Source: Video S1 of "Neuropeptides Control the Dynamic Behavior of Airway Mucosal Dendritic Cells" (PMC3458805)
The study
The authors use two-photon time-lapse imaging of living mouse lung slices to ask whether signals from nerves, including neuropeptides, affect the behaviour of dendritic cells (DC) in the airway mucosa.

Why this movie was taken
It is the representative recording of airway DC in a main bronchus after electrical field stimulation (EFS), which is used to trigger neuropeptide release from nerves; the caption gives the time as 1 h after EFS. The tissue is a 300 µm living lung slice from a CD11c-EYFP transgenic mouse, kept at 37°C with medium supply. Yellow: CD11c+ cells (EYFP), taken as airway DC where they co-localise with the collagen. Blue: second harmonic signal of collagen fibres closely underlying the airway epithelium (both excited at 920 nm). Single panel, a 3D view of z-stacks (1 µm steps, 30 to 60 µm deep), one stack per minute; the printed clock runs from 0 to 54 min. Scale bar 100 µm. A colour bar marked Time is at lower right. No unstimulated control is shown.

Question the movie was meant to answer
How do the CD11c+ cells in the airway mucosa behave over about an hour after EFS?

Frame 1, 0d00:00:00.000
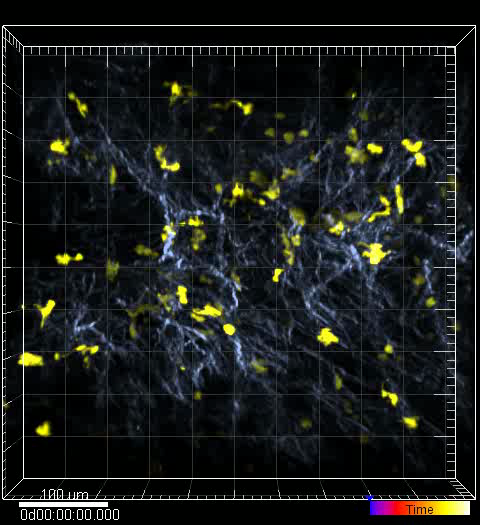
The airway mucosa is a sentinel tissue: in other work, dendritic cells sit within and just beneath the epithelium, extend processes to sample antigen, and some later leave for the draining lymph nodes. They are often found beside CGRP-containing sensory nerve fibres, and neuropeptides such as CGRP are reported to modulate them [PMC4088366]. Field stimulation was used here to trigger peptide release, and the recording asks how the CD11c+ cells move and reshape afterwards. Neither nerves nor peptides are labelled, so their action can only be inferred.

At clock zero, the EYFP-expressing cells are scattered singly and in loose groups through a mesh of collagen bundles, the scaffold beneath the epithelium. Many lie on or beside fibres, the location used to call them airway DC. That location does not exclude macrophages, because CD11c+ bronchus-associated macrophages are themselves enriched in collagen-rich regions under the bronchial epithelium [PMC9560158]; cells in collagen-poor areas are no more certain. Their shapes are mixed: one large cell spreads several short processes, others are elongated or bent, and a few are compact and rounded. That probably reflects sampling, crawling and resting cells, or different subsets. Dimmer cells may simply lie deeper. One frame cannot show motility, and without an unstimulated control this state cannot be credited to the stimulation.

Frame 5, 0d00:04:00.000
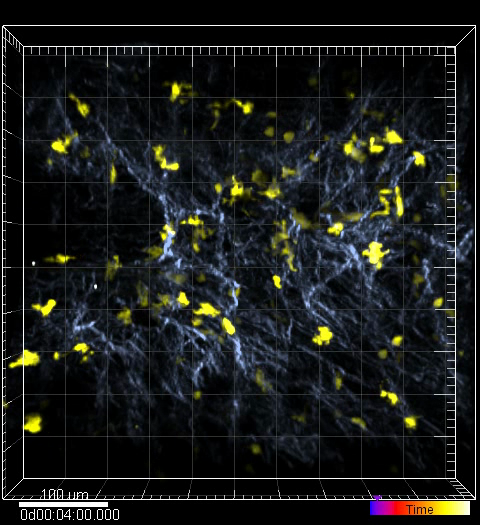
The CD11c+ cells are alive and actively remodelling, and they fall into at least two behaviours: some crawl, while others hold position and work their processes. Because the collagen mesh stays in register, the displacements belong to the cells rather than to slice drift. In one touching pair at the far edge of the mesh, a cell stretches away, detaches within two minutes and travels about 23 µm by 4 min while its partner stays, nearly 6 µm/min. That is close to the 4.8 µm/min reported for immature dendritic cells in microchannels [PMC8487646]. A compact cell in a collagen-poor area also travels, more slowly, at about 3 µm/min.

The large multi-process cell instead stays anchored while its outline changes, and another withdraws one arm and pushes out a new one to the side. A dim cell beside a thick collagen bundle extends a long process and retracts it within minutes, which looks like probing. Actin-driven protrusion and actomyosin contraction probably power both modes. Whether neuropeptides set this activity cannot be told without a control.

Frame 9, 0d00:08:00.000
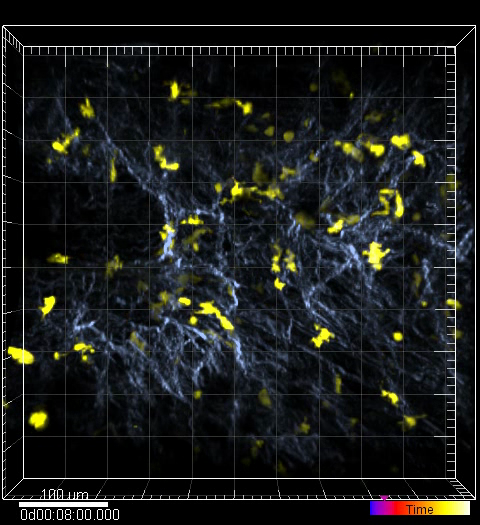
Most CD11c+ cells still hold their ground and reshape, but one dim cell now migrates from a collagen-poor gap into the fibre mesh. It is compact at 4 min, barely moves until 5 min, stretches to about 30 µm by 6 min and then draws its rear in, ending about 30 µm away at 8 min. That averages 7 to 8 µm/min, but the fast stretch lies between 5 and 7 min, at roughly 10 to 12 µm/min. Its path runs within about 30 degrees of the local fibres, so the collagen may guide it or set the gaps it squeezes through, though the alignment is loose.

Several cells instead withdraw processes: one beside the mesh loses its side arm, and a large cell at the border of the imaged field pulls in a long extension and becomes ovoid. Local actomyosin contraction could do this without moving the cell far. Elsewhere, two neighbouring pairs become linked by processes. These may be real contacts, though cells at different depths could overlap in this view. The large multi-process cell stays anchored. This variety within one tissue suggests that cell state or local niche matters, whatever the stimulation contributes.

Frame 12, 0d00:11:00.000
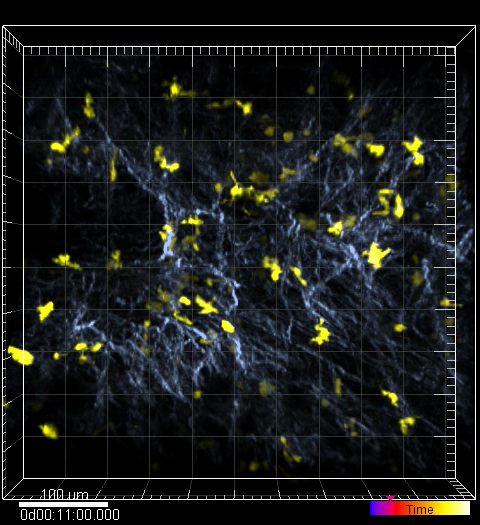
The CD11c+ cells keep a mixed pattern of crawling and reshaping in place, and some crawlers turn back. At the far edge of the mesh, the cell that left its partner in the first four minutes returns: it advances about 15 µm between 8 and 11 min and rejoins the same stationary neighbour, with the two looking linked from 9 min. Its excursion therefore ended near where it began, as expected of patrolling rather than departure, though crowding could also explain the meeting. A rounded cell in the fibre-poor area likewise moves nearly 20 µm back past its starting place, about 6 µm/min, elongating and dimming, perhaps as it goes deeper. It could be a macrophage rather than an airway DC.

Apparent contacts keep changing in the fibre mesh. Two cells joined at 8 min separate by 9 min; one compacts, while the other briefly touches a neighbour on its opposite side, then draws back. Nearer the anchored cell, a small bright cell merges in outline with a dim, wavy neighbour at 9 min and is still joined at 11 min. Depth overlap remains possible in each case. A rounded cell beside the first pair stretches into a curved process along the collagen. The large multi-process cell remains anchored, so motility still differs cell by cell instead of rising together.

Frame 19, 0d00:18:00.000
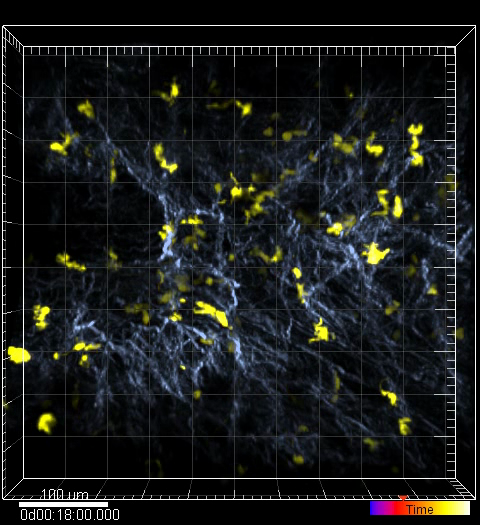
The CD11c+ cells keep regrouping, as apparent contacts both break and re-form in the fibre mesh. Nearer the anchored cell, the bright cell that had joined a dim, wavy neighbour separates from it at 13 min and crawls about 12 µm in the next two minutes, near 6 µm/min, until it lies against another cell beside the collagen. There it stops and rounds up. The central pair that touched at 8 min and parted at 9 min meets again: a thin process spans the gap by 15 min, and the two form a continuous streak at 17 to 18 min. Repeated meeting of the same neighbours could mean signalling or simply crowding, and their depths are not certain.

A small bright cell beside that pair shrinks to a speck in the last two minutes, probably by leaving the imaged depth. Probably the same cell that had migrated into the mesh draws up a tail of about 30 µm between 11 and 14 min and becomes compact back at the mesh border, so it turned round. A cell at the far edge of the mesh lengthens, and one in the fibre-poor area changes from ovoid to cup-shaped with little displacement. Contractile and protrusive actin probably drive these changes. The large multi-process cell remains anchored, so there is no sign of a tissue-wide shift into migration.

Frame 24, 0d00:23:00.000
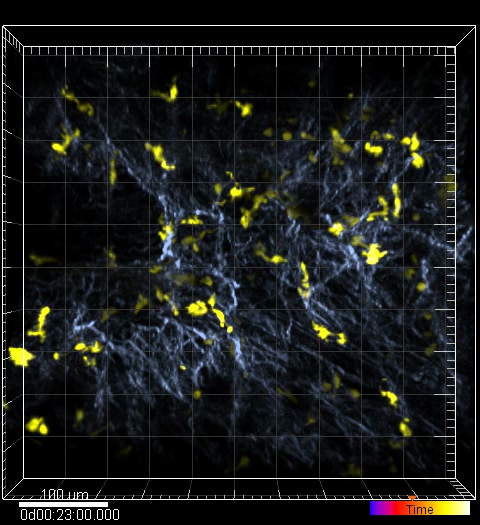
Several CD11c+ cells now reach outward, but only some follow with their bodies. The clearest crawler lies in the fibre-poor gap: its front creeps forward until the cell spans about 50 µm at 21 min, then its rear comes forward and the cell ends about 35 µm away at 23 min, averaging about 7 µm/min. Probably actin protrusion leads and myosin contraction frees the rear; its strong dimming suggests it also goes deeper.

By contrast, a cell near the collagen strand at the mesh edge sends out a process about 30 µm long while its body stays. Another, lower in the mesh, pushes an arm sideways by 21 min, and the tip swells by 22 to 23 min, which could be probing or the start of a move.

The longer contact noted at 18 min has loosened by 23 min, one partner rounding up and the other narrowing along the collagen, so it was no stable attachment. The large multi-process cell remains anchored, and behaviour still differs from cell to cell.

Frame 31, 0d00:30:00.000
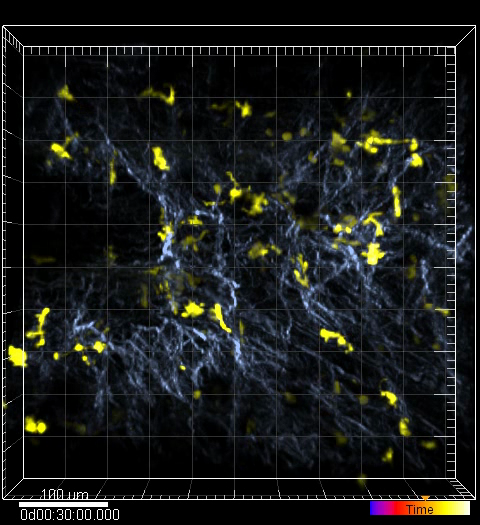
The CD11c+ cells now mostly shorten, branch or re-aim their processes, while two that reached out earlier bring their bodies after them. The cell near the collagen strand at the mesh edge, whose body had stayed put at 23 min, empties forward into its long process: its main mass shifts about 25 to 30 µm by 30 min, near 4 µm/min, and the old rear disappears. The swollen-tipped arm lower in the mesh also starts a small move: its thin neck fills by 28 min, and the cell becomes one streak along the collagen, its rear advancing about 10 µm. Rear contraction probably pushes the cell contents into the arm in both.

In the upper mesh, a straight process spanning about 35 µm joins two bright cells, first at 25 min, broken at 26 and held from 27 to 30 min. It could be a real contact, but dim signal already moved in that gap, so a third cell or depth overlap remains possible. Near the anchored multi-process cell, a neighbour forks and extends a new arm toward it. Other stretched cells draw in and become compact without travelling. Reaching can therefore end in either migration or withdrawal.

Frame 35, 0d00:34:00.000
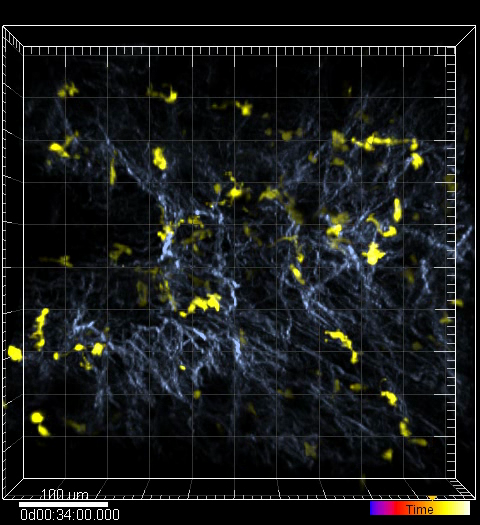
The CD11c+ cells again pair rear withdrawal with new contacts, so pulling in a process does not always mean standing still. In the central mesh, an elongated cell retracts its tail by more than 20 µm, mostly by 32 min, and bunches against its multi-lobed neighbour until the two look continuous at 34 min. Actomyosin contraction probably draws in the tail; whether the membranes touch is unresolved.

A cell lower in the mesh advances its tip by over 10 µm and turns it, while its rear follows by only about half that, so it stretches as it creeps. Another briefly curls its arms into a loop at 31 min, then opens it, perhaps probing around a fibre or another unlabelled structure.

The forked neighbour of the anchored multi-process cell swings its main mass away, so that approach was transient. The upper-mesh bridge persists, making chance overlap less likely, though a third cell remains possible.

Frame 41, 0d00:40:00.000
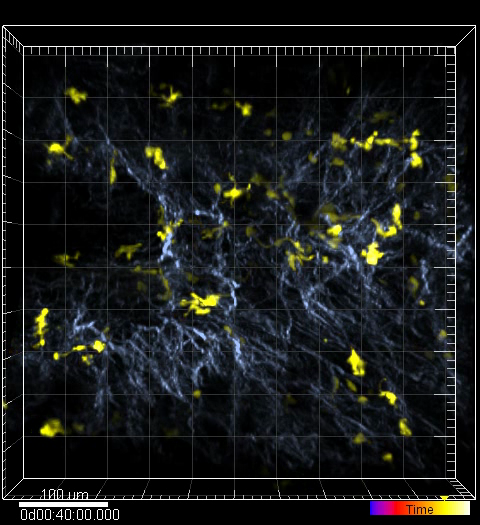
Tail retraction now completes a slow crawl in one CD11c+ cell. The cell that was stretching lower in the mesh draws in a rear extension of more than 30 µm while its front advances roughly 15 µm, so by 40 min it is compact and its centre has moved about 27 µm, near 4.5 µm/min. Actomyosin contraction probably pulls in the rear; a speck left where the tail tip lay at 35 min may be a shed fragment.

In the central mesh, the two cells that bunched together at 34 min now share one outline, whose area matches the sum of both, so they probably lie pressed together or overlapping. The trailing end of this pair becomes several finger-like processes by 39 min with little net travel, perhaps renewed probing. Two rounded bodies in the fibre-poor area draw apart to a thin strand at 35 to 36 min, then come together by 40 min: either two tethered cells or one dumbbell-shaped cell shortening.

The upper-mesh bridge breaks at 37 to 38 min and links again at 39 to 40 min, as a dimmer body in the gap shifts from one bright cell to the other and back. A third cell crawling between the two therefore probably made much of the bridge. A cell at the border of the imaged field shrinks and vanishes, probably by leaving the volume. The anchored cell still stays put.

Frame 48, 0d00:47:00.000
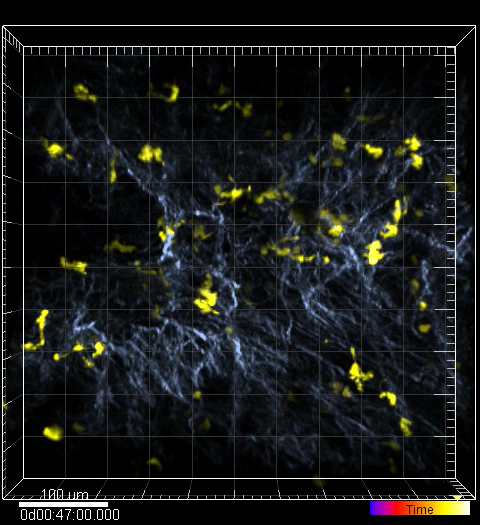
The CD11c+ cells both patrol and re-aim. In the fibre-poor area, a rounded cell makes the clearest journey: it crawls about 24 µm one way between 40 and 43 min, turns, and is about 28 µm back at 47 min, close to where it began. At 7 to 8 µm/min it is among the fastest cells here, yet it gains no ground, like a cell searching a small territory. It may be a macrophage rather than a DC.

The bunched pair beside the central collagen bundles draws in its trailing fingers by about 44 min, narrowing from about 45 to 30 µm. A process then extends at right angles to the former axis while the mass shifts little. Probably actomyosin contraction clears the old side and actin protrusion opens a new one. A long cell near the border of the imaged field keeps one tip fixed and grows a sideways foot of roughly 20 µm from the other, probably probing. The cell that compacted lower in the mesh moves on about 10 µm and branches again by 46 to 47 min, so its compact shape was a phase of crawling, not rest.

The upper-mesh bridge is broken from 41 min. A dim body draws away from one bright cell and gathers beside the other, which supports a third cell rather than a lasting contact. Behaviour remains uncoordinated between cells.

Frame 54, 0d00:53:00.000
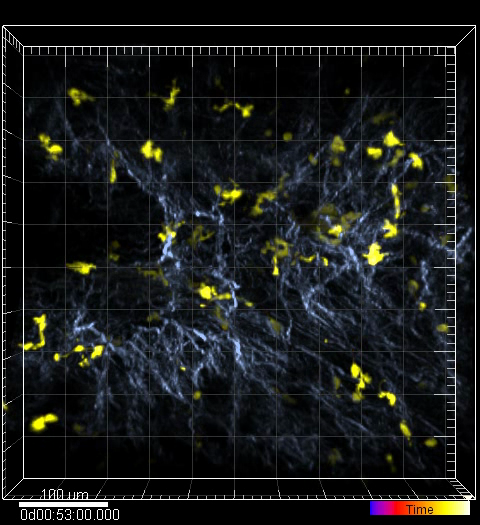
The CD11c+ cells are still crawling and re-aiming late in the recording, so the slice's motility machinery has not run down. At the far edge of the upper mesh, a bright cell leaves its touching partner and travels about 25 µm, mostly after 49 min and near 6 µm/min, while the partner stays. It is apparently the same cell that left this partner in the first four minutes and came back, and it ends at nearly the same spot, so this looks like repeated excursions over one beat. The dim third body near the old bridge now stands apart as a separate streak.

In the central mesh, the bunched mass withdraws its upper arm and sends a new one about 20 µm to the neighbouring collagen bundle by 49 min. From 52 min a bright tip shows beyond the bundle, about 20 µm farther on, while the arm's link to the rounded body thins. Probably one of the two cells that came together at 34 min is now crawling out under or over the bundle, although a very long process is possible.

In the fibre-poor area, a compact cell pushes out one way at 49 to 50 min, pulls back, then extends from another side and shifts roughly 15 µm. The branched cell lower in the mesh withdraws its upper process by about 15 µm in the last minute. The large multi-process cell remains anchored. Behaviour stays mixed, and without a control none of it can be assigned to neuropeptides.

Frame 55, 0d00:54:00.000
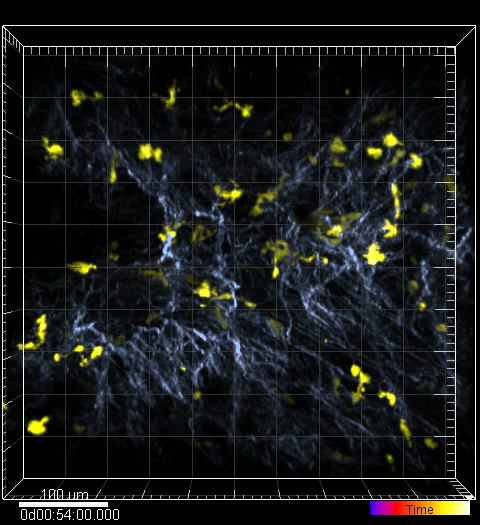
In the last minute, the CD11c+ cells still move cytoplasm between body and processes faster than they travel. In the central mesh, the arm that reached the collagen bundle now lies apart from the rounded body, keeping only a thin trailing tail, and its bright tip beyond the bundle lengthens by a few micrometres. This favours a second cell crawling away over a process of the first. A two-lobed cell in the fibre-poor area draws one lobe in by nearly 10 µm, leaving a thin stub as its main body rounds and broadens; actomyosin contraction probably pushes the lobe's contents back. A second cell, by the sparse upper collagen, also shrinks one lobe into its body, while its neighbour lengthens an arm by roughly 10 µm to a swollen tip. A similar tip preceded a small move earlier, but the recording ends before this one resolves. The large multi-process cell stays anchored, as do most others.

Over 54 minutes, then, these cells remained motile: a minority crawled at about 4 to 8 µm/min, several of them out and back, while most reshaped in place and formed short-lived apparent contacts, with no shared direction. Cell type, subset or local niche may explain the mixture; whether stimulation raised or lowered motility needs an unstimulated control.

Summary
Airway dendritic cells are sentinels. In other work they sample antigen with mobile processes, and some later leave for lymph nodes. Here, CD11c-EYFP cells occupy the collagen scaffold beneath the epithelium, where nerve-released neuropeptides could reach them, although neither nerves nor peptides are labelled.

Throughout the 54 min, most cells stayed near their starting places while extending, branching and withdrawing processes. Among bright tracked cells, the median net shift over 5 min was about 2 µm, and only about 6% of such intervals exceeded 15 µm. A minority crawled at about 4 to 8 µm/min, as at 0-4, 5-8, 13-15, 18-23, 34-40, 40-47 and 49-53 min. Crawlers stretched forward and then drew in the rear, probably by actin protrusion and actomyosin contraction. Several went out and back: a far-edge cell left its partner at 0-4 min, rejoined it by 11 min, and apparently left again after 49 min. Many extensions were retracted, which suggests probing. Apparent contacts came and went: one central pair met, parted, met again, then shared one outline from 34 min until one member probably crawled out at 52-54 min. The large multi-process cell stayed anchored from 0 to 54 min. The cells showed no shared direction or tissue-wide shift into migration, and remodelling continued to the end.

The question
The movie answers this partly. After EFS, CD11c+ cells are mostly local remodellers with intermittent crawling by a minority. Comparing 0, 11, 30, 40 and 54 min shows this: the anchored multi-process cell and several others keep their places, while the lower-mesh cell changes shape and relocates, mostly between 30 and 40 min. The minute-by-minute frames at 18-23 and 34-40 min show crawling most clearly.

The movie cannot show whether EFS or neuropeptides raised, lowered or left this motility unchanged, because it has no unstimulated or pre-stimulation recording. A mixture alone is not evidence of an effect: in lung slices from naive mice, CD11c-YFP dendritic cells moved their whole bodies while bronchus-associated macrophages probed with little net movement [PMC9560158], and tracheal dendritic cells migrated minimally but worked their dendrites over minutes [PMC4366375]. Some cells, on or off collagen, may be macrophages, and movement in depth is poorly resolved.

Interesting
1. One cell switches mode. The lower-mesh cell stays nearly in place until about 21 min, then ends roughly 60 µm away, its path within about 15 degrees of the local fibres. Anchored and crawling cells may therefore be interchangeable states, at least in part. I am fairly confident of the switch, less so of fibre guidance. Longer tracking with fibre-orientation analysis and ROCK or integrin inhibition would test it.

2. Cells that never move stand beside crawlers. The large multi-process cell only works its outline, and a few small, rounded cells barely change at 0, 11, 30, 40 and 54 min. The first could be a bronchus-associated macrophage, the others another subset, resting or dying cells. The immobility is clear but the identity is unknown. A CX3CR1 reporter, macrophage markers, CD103 and viability dye would help.

3. Apparent bridges between cells form and break within minutes. The upper-mesh bridge, seen from 25 min and gone from 41 min, probably contained a dim third cell that shifted between two bright ones and later stood apart. My confidence in the third cell is moderate, and in true membrane contact low. Two-colour mosaic labelling, finer depth sampling and dye or antigen transfer would distinguish contact from overlap.

